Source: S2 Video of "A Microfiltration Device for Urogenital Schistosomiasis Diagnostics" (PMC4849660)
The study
The authors build a PDMS-on-glass microfluidic chip meant to isolate eggs of the parasite Schistosoma haematobium from urine. A chamber holds a linear array of 15 trumpet-shaped traps, each 100 µm high and 25 µm wide in its narrow region. The eggs, isolated from infected hamsters, are oval (about 140 × 60 µm) with a spine at one end. A syringe pump drives the flow, and the authors test different operating conditions.

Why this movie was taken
It is part of the tests of how flow rate affects the device, here at 3000 µl/min, the highest rate tested. It is a single brightfield view with no stain or fluorescent marker; a 2× objective was used for time-lapse work. Images were taken at 1 s intervals and the stated duration is 15 s, though the file holds about 32 distinct frames, so exact timing is uncertain. Whether this sample was saline or urine is not stated, nor is the flow direction for this movie. Scale bar 500 µm.

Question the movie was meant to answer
How do the eggs behave at the traps at this flow rate?

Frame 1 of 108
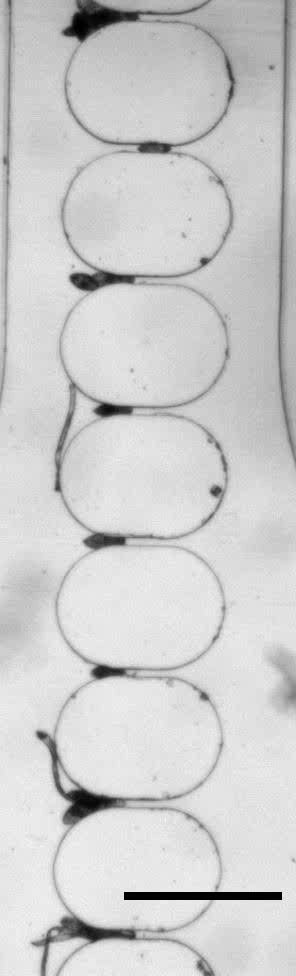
The system is a row of *Schistosoma haematobium* eggs held against flow. Each egg has a cross-linked protein shell, which in a mature egg encloses a miracidium larva, and a spine at one end. At about 60 µm wide, an egg should wedge in a 25 µm constriction while fluid passes around it in the 100 µm-high channel. The shell is tough but somewhat flexible, so capture depends on drag and pressure versus shell stiffness and wall friction. The test is whether 3000 µl/min pushes eggs through.

The traps are already loaded. Most eggs sit end-on in the same side of the gaps, with narrowed leading ends inside and wider bodies outside, so that side is probably upstream. Long-axis entry presents the smallest cross-section to the constriction. Some traps hold more than one egg: in the close-up, a second egg is stacked behind a wedged one. In the gap above, a single egg lies much deeper, near the far opening, squeezed to roughly half its normal width. It is also short, about 110 µm against about 140 µm for a free egg, so the displaced volume has probably bulged into the depth of the channel. Its shell has evidently yielded without visible rupture, making it the likeliest to escape. Fibres caught at several pillars and traps may add local resistance. One frame cannot show movement, or whether the larvae are alive.

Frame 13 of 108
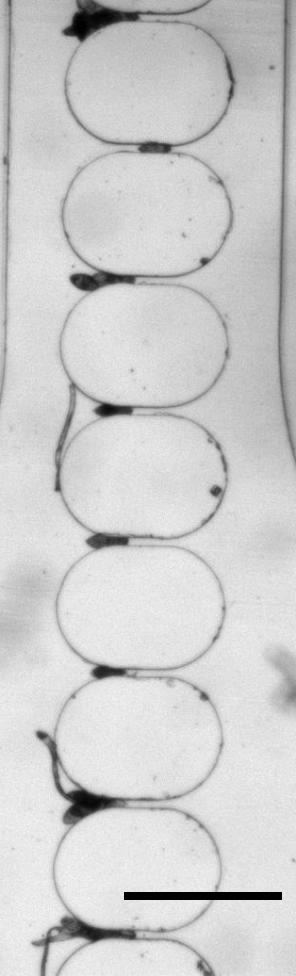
One egg is being driven deeper into its trap while its neighbours hold. The lone egg in the trap below the central pillar slides inward by roughly 10 µm, in two similar steps of about 5 and 4 µm, probably about a second apart. Both its blunt leading end and its tapered trailing end advance together, and its length stays near 133 µm, so the egg has slipped along the walls rather than simply stretched. Its direction supports the earlier guess about which side is upstream.

The drag and pressure drop across the plugged gap are therefore probably exceeding wall friction by a small margin. As more of the wide midbody enters the narrow channel, the shell must compress further and press harder on the PDMS, which should oppose the slide, but no clear slowing shows yet.

The deeply lodged, squeezed egg that looked likeliest to escape has not measurably moved, so depth alone does not predict release. The leading egg of the stacked trap shifts by only about 2 µm, near the image resolution. No egg has passed through or visibly ruptured.

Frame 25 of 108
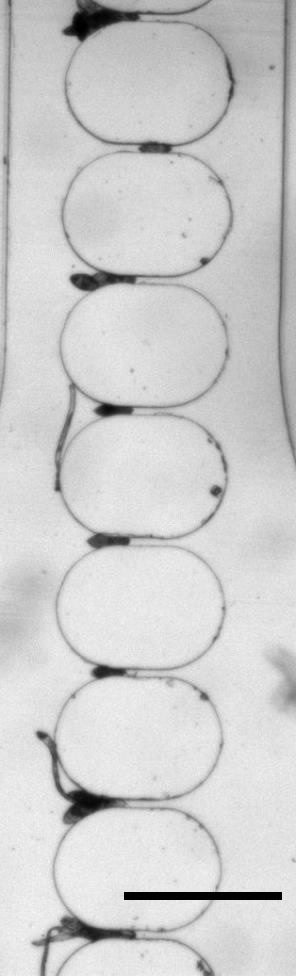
The one mobile egg, in the trap just below the central pillar, keeps creeping into the constriction. It advances a further 4 µm or so in this interval, which contains one new view of the array, so its pace of about 4–5 µm per second is essentially unchanged. Its leading and trailing ends again shift together while the neighbouring pillars stay put, so this is a small slip of the whole egg along the walls.

A steady slide fits a load just above what friction can hold: as the wide midbody is drawn in, the shell is slowly compressed and the egg gives ground without either locking or breaking free. The increasing squeeze has not yet stopped it. A gradual yielding of the shell, or of the soft PDMS walls, could set this pace.

The deeply lodged, squeezed egg, the stacked eggs and the trapped fibres show no clear movement, with shifts of about 2 µm or less. No egg has escaped or visibly ruptured, so retention is holding at this flow rate so far.

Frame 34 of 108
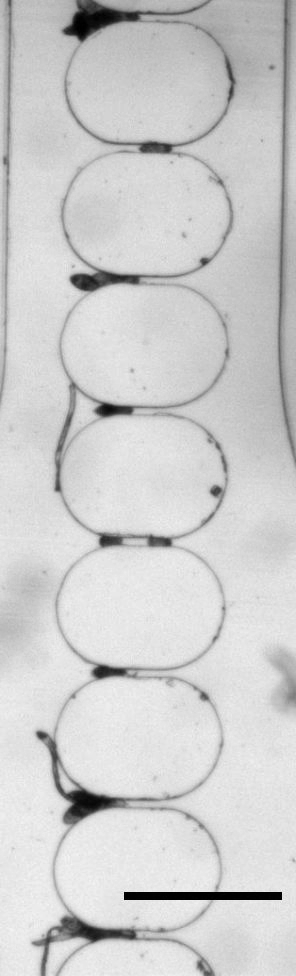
The slowly slipping egg in the trap below the central pillar has suddenly given way. It first creeps another 4–5 µm as before; then, within one step, two blunt dark bodies about 75 µm long occupy its trap, with roughly 80 µm of clear space between them. The leading edge has jumped about 130 µm to the far end of the constriction, and the tapered tail is gone.

The bodies together measure about 150 µm, somewhat more than the original 136 µm egg. The shell may have torn, with its front half driven ahead. Alternatively, the whole egg may have been squeezed to the far end, shortening as the deep egg near the top has, with a new egg or a tightly packed companion behind it. This movie cannot show whether a larva was expelled.

A second egg is also yielding. In the stacked trap, the leading egg's front moves in by about 4 and then 8 µm, faster than before, while the egg queued behind it stays put. The leading egg is probably stretching or sliding out from under its follower. The other neighbours hold, and nothing is seen leaving either trap yet.

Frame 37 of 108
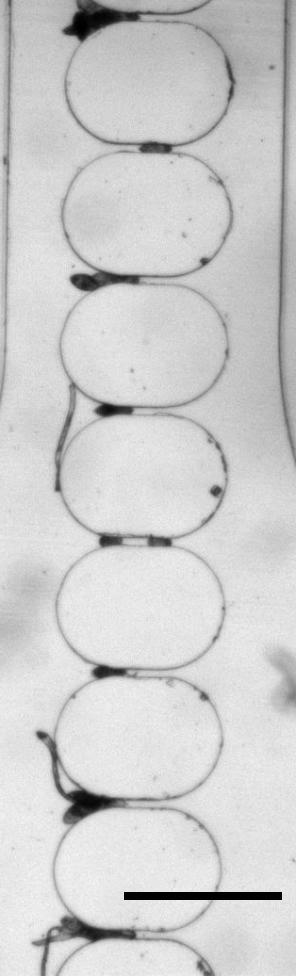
The two bodies in the failed trap look exactly as before, but this step carries no new view of the array: both images come from the same exposure. Their stillness therefore does not show that they have come to rest, or that friction on the PDMS again balances the drag.

The view still bears on what happened. Each body spans the narrow channel from wall to wall. The upstream body is the darker of the two and the advanced one is paler apart from its leading tip, the reverse of the dark front and paler rear of the intact egg. This weakens the simple reading of one egg torn in half, because a torn front half should have stayed the darker piece. A new egg or debris may have filled the rear, or contents may have shifted inside a damaged shell; the images cannot decide.

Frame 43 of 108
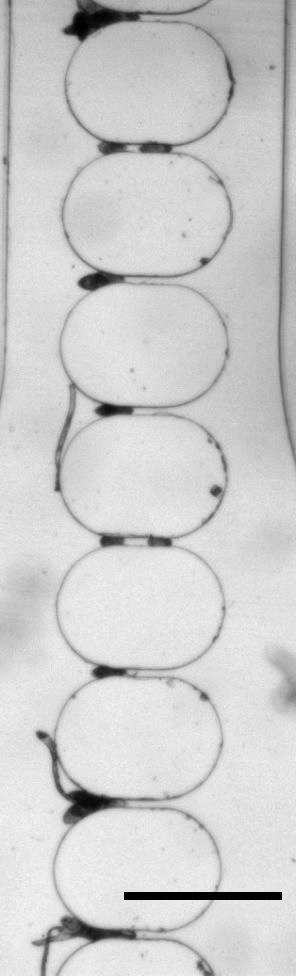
The array is both losing and catching eggs. In the stacked trap, the next gap below the deeply squeezed egg, the wedged leading egg has gone. The egg queued behind it has moved up roughly 30 µm into the mouth, leaving one egg-length body (about 145 µm) where the stack spanned about 220 µm. The lost egg probably deformed and was swept downstream: the second egg blocked its way back, although its passage was not caught. Its front had been sliding in faster at each step, so this loss looks like the end of a slip that ran away. This is the clearest sign so far that 3000 µl/min can force an egg through. The advancing egg has replugged the gap.

The deeply squeezed egg still holds, and a new egg has lodged at its mouth, so flow still reaches that partly blocked trap. Together they form two bodies with clear space between, much like the trap below the central pillar, where the upstream body creeps in by about 5 µm. A deep egg plus a newcomer is therefore a stronger explanation there than the tearing I raised, though its short pieces leave damage possible.

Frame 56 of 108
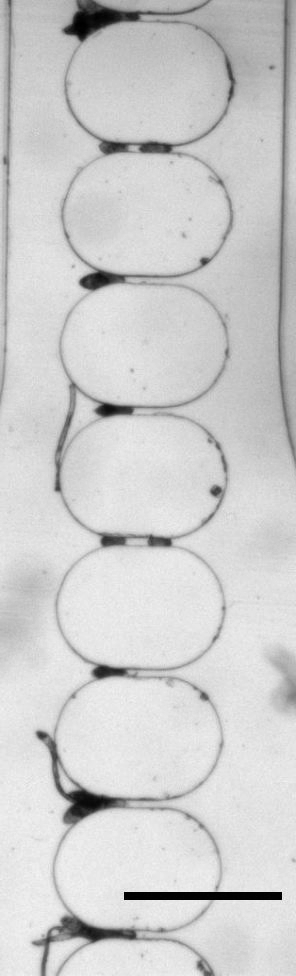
The array has gone back to holding, but its newest plugs are creeping. No egg passes through, arrives or visibly ruptures, and both two-body traps keep clear gaps. The egg that moved up after its neighbour was lost has stayed wedged at the mouth, so the replacement plug is bearing the load that its predecessor could not.

The upstream bodies in the two-body traps each push their leading ends in by about 5 µm, with their trailing ends following by 4 µm in the upper trap and 2 µm below the central pillar. The replacement egg advances about 2 µm at both ends. These shifts are close to the image resolution, but the pillars and the longer-seated eggs stay put. Front and tail move the same way, so the plugs are slipping inward along the walls; the one below the central pillar also lengthens slightly as its front is drawn into the constriction.

Newly lodged shells are thus still yielding under drag, whereas older plugs probably grip more firmly. Holding here is relative: both earlier failures came in eggs that were already creeping.

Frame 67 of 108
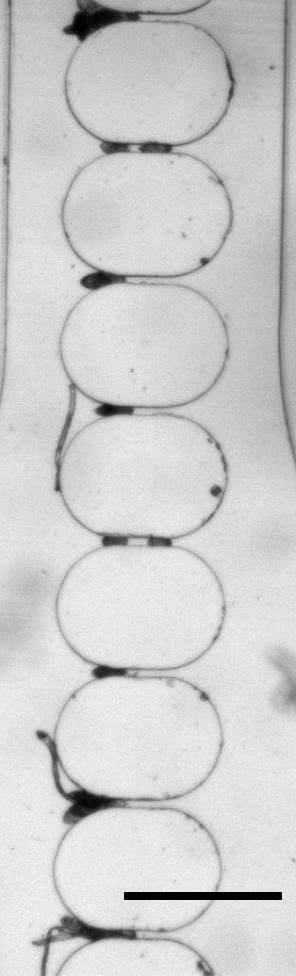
The array is still holding, but the three most recently moved plugs have crept further into their traps. The single egg that replaced its lost neighbour advances about 2–3 µm. The upstream bodies in the two-body traps above it and below the central pillar advance by about 5–6 µm at their fronts. These shifts are near the image resolution, but they continue at the pace of the previous step while the pillars and the longer-seated eggs stay put within about 1 µm.

Tip and tail again move together, apart from a slight further lengthening of the plug below the central pillar. Continued creep at a similar pace is easier to explain by a steady load slowly overcoming friction and shell stiffness than by a passing rise in pressure. The longer-seated plugs apparently grip firmly enough to resist.

In both two-body traps, the clear space narrows slightly without the deeper body moving. Fluid between them must therefore leak past, probably above or below the eggs in the 100 µm-high channel. No egg escapes or visibly ruptures.

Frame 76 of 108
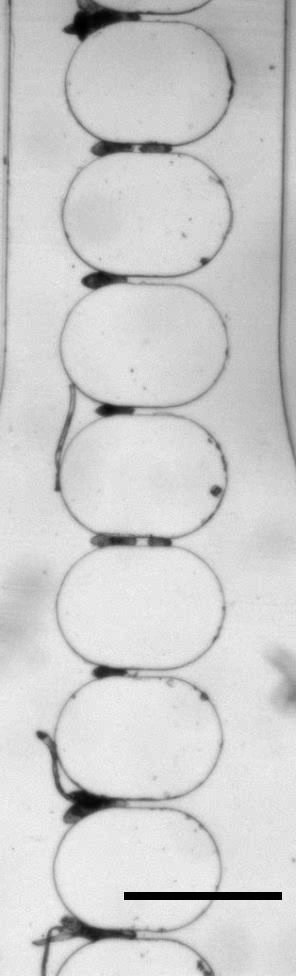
Both two-body traps have probably caught another egg, so even these doubly plugged gaps still draw fluid. Early in the interval, the upstream body in the upper trap lengthens from about 90 to 130 µm, gaining a rounded end outside the mouth. Late in the interval, the one below the central pillar changes the same way, from about 85 to 140 µm. A wedged shell is unlikely to grow against the flow, so a newcomer joining behind is the better explanation. The added length is less than a full egg, and a darker band has appeared where the two would lie over each other, so the newcomer probably overlaps the older plug within the 100 µm depth.

Below the central pillar, the plug's leading edge slides 8 µm before the newcomer is seen and 19 µm as it arrives, while the deepest body stays put. Impact or added drag probably drives that larger step, although the slide was already quickening. In the upper trap, arrival brings no such jump: the front advances 7 and then 6 µm, little more than before.

The two arrivals are separate in time, which favours local loading over a shared pressure surge. No egg is seen leaving, and the other traps hold apart from creep near the image resolution.

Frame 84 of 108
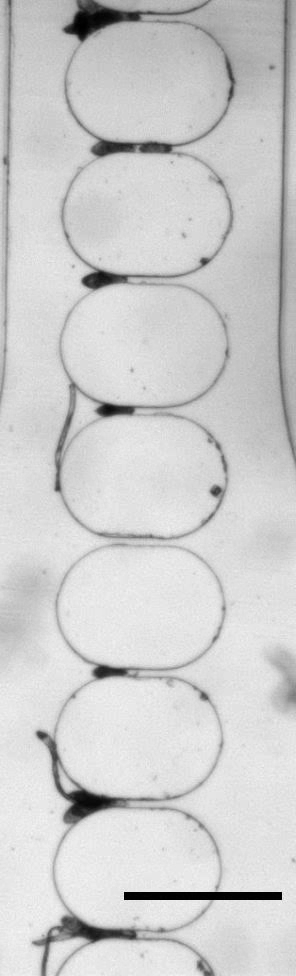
The array has lost an entire plug: the trap just below the central pillar is now empty. Its deep body, upstream plug and probable newcomer all disappear in a single step, probably within about a second of the newcomer first being seen. The open, egg-free constriction and the earlier inward slips suggest that they were swept downstream, although their passage was not caught. The missing bodies cannot show whether the shells survived squeezing or tore.

The loss follows the newcomer's arrival directly. It probably blocked much of the remaining leak path, raising the pressure drop until wall friction gave way, and the upstream bodies may then have pushed the deep one out. Because the upstream plug was already sliding faster before that arrival, a slip that was going to run away anyway is also possible, as is a pump fluctuation.

The similarly loaded upper trap still holds its deep egg, so stacking alone does not guarantee immediate release. Its upstream plug has nevertheless slid in another 8 µm, cutting the clear space from about 13 to 4 µm. The emptied gap should now carry more flow, easing pressure on its neighbours; the eggs on either side of it show no clear movement. No egg has yet refilled it.

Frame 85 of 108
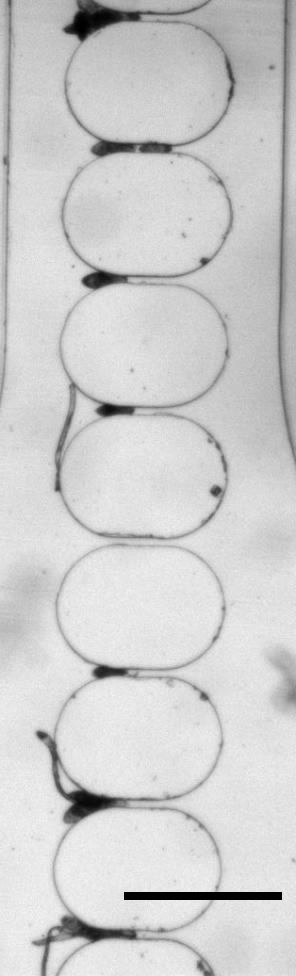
The array did not visibly change over this step, and it could not have: both views come from the same exposure. The emptied trap stays open, and the neighbouring eggs keep their positions and shapes, including the upper trap, where a narrow clear space still separates the deep body from the plug behind it, and the single egg wedged in the next trap down.

This says nothing about retention, because the eggs were not observed at a new time. It neither supports nor weakens the idea that wall friction and shell stiffness hold the remaining plugs, or the suggestion that the open gap relieves pressure on its neighbours.

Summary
*Schistosoma* eggs are held where a 60 µm-wide shell meets a 25 µm constriction. Drag and pressure push each egg in, while shell stiffness and wall friction probably resist. The file holds only 12 separate exposures, each repeated about eight times and the last held to the end. At the stated 1 s spacing they span about 11 s.

The traps begin loaded, mostly with eggs wedged end-on. The egg below the central pillar creeps inward at a steady 4–5 µm per exposure. By frame 34 (about 5 s), a deep body and an upstream plug occupy its trap. Meanwhile the leading egg of the stacked trap slides faster and faster; by frame 43 (6 s) it has gone, its follower has replugged the gap, and a newcomer has lodged behind the deeply squeezed egg. The newest plugs keep creeping, and the two-body traps each probably gain another egg (frames 68 and 76, 9–10 s). By frame 84 (11 s), the trap below the central pillar is empty. The other visible traps stay plugged, moving only a few micrometres. Continuous creep is thus broken by abrupt, local failures.

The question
The movie answers much of it. At 3000 µl/min the traps catch and hold many eggs, but retention is not secure. Eggs are squeezed deep into the constriction (frames 1, 34), one is lost from the stacked trap (frames 34 to 43), and one trap empties completely (frames 76 to 84). New eggs can replug or double-load a gap (frames 43, 68, 76).

Escape is inferred from disappearance; no egg is caught leaving. Rupture is not shown: a deep egg plus a newcomer explains the two-body traps at least as well as tearing does. In the companion movie at 300 µl/min, the eggs caught stop at the trap mouths, and the two watched longest advance by no more than about 3 µm over some 50 images. This fits an effect of flow rate, but that array was also nearly empty, so crowding is not separated from speed. Neither movie gives an escape rate for all 15 traps.

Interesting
1. The deep bodies are short: about 108 µm in the upper trap and 76 µm below the central pillar, against about 140 µm for a free egg. An ellipsoid of 140 × 60 µm reshaped to fill a 25 × 100 µm channel would be about 106 µm long, so bulging in depth could explain the first without any loss of contents. The second could be a smaller egg, since recorded lengths run from 83 to 170 µm [PMC10054267], or a fragment. The shortening is clear, the cause uncertain. Confocal imaging and hatching or viability tests on recovered eggs would help.

2. Creep may warn of release. Before its loss, the stacked egg's front advanced about 1, 2, 4 and then 8 µm per exposure; the central upstream plug went 5, 5, 6, 8, then 19 µm. The first central egg gave way without speeding up, so the sign is not universal. Softening of the shell, or falling contact as the midbody passes, could explain it. Single-egg pushing at fixed pressure, with maturity scored first, would test it.

3. Total loss directly follows a probable newcomer, yet the similarly loaded upper trap still holds, with its plug closing on the deep egg. Extra plugging may raise the pressure drop until friction fails. Confidence is low, from one event. High-speed imaging with pressure recording, adding eggs one at a time, would separate this from a slip already under way or pump fluctuation.

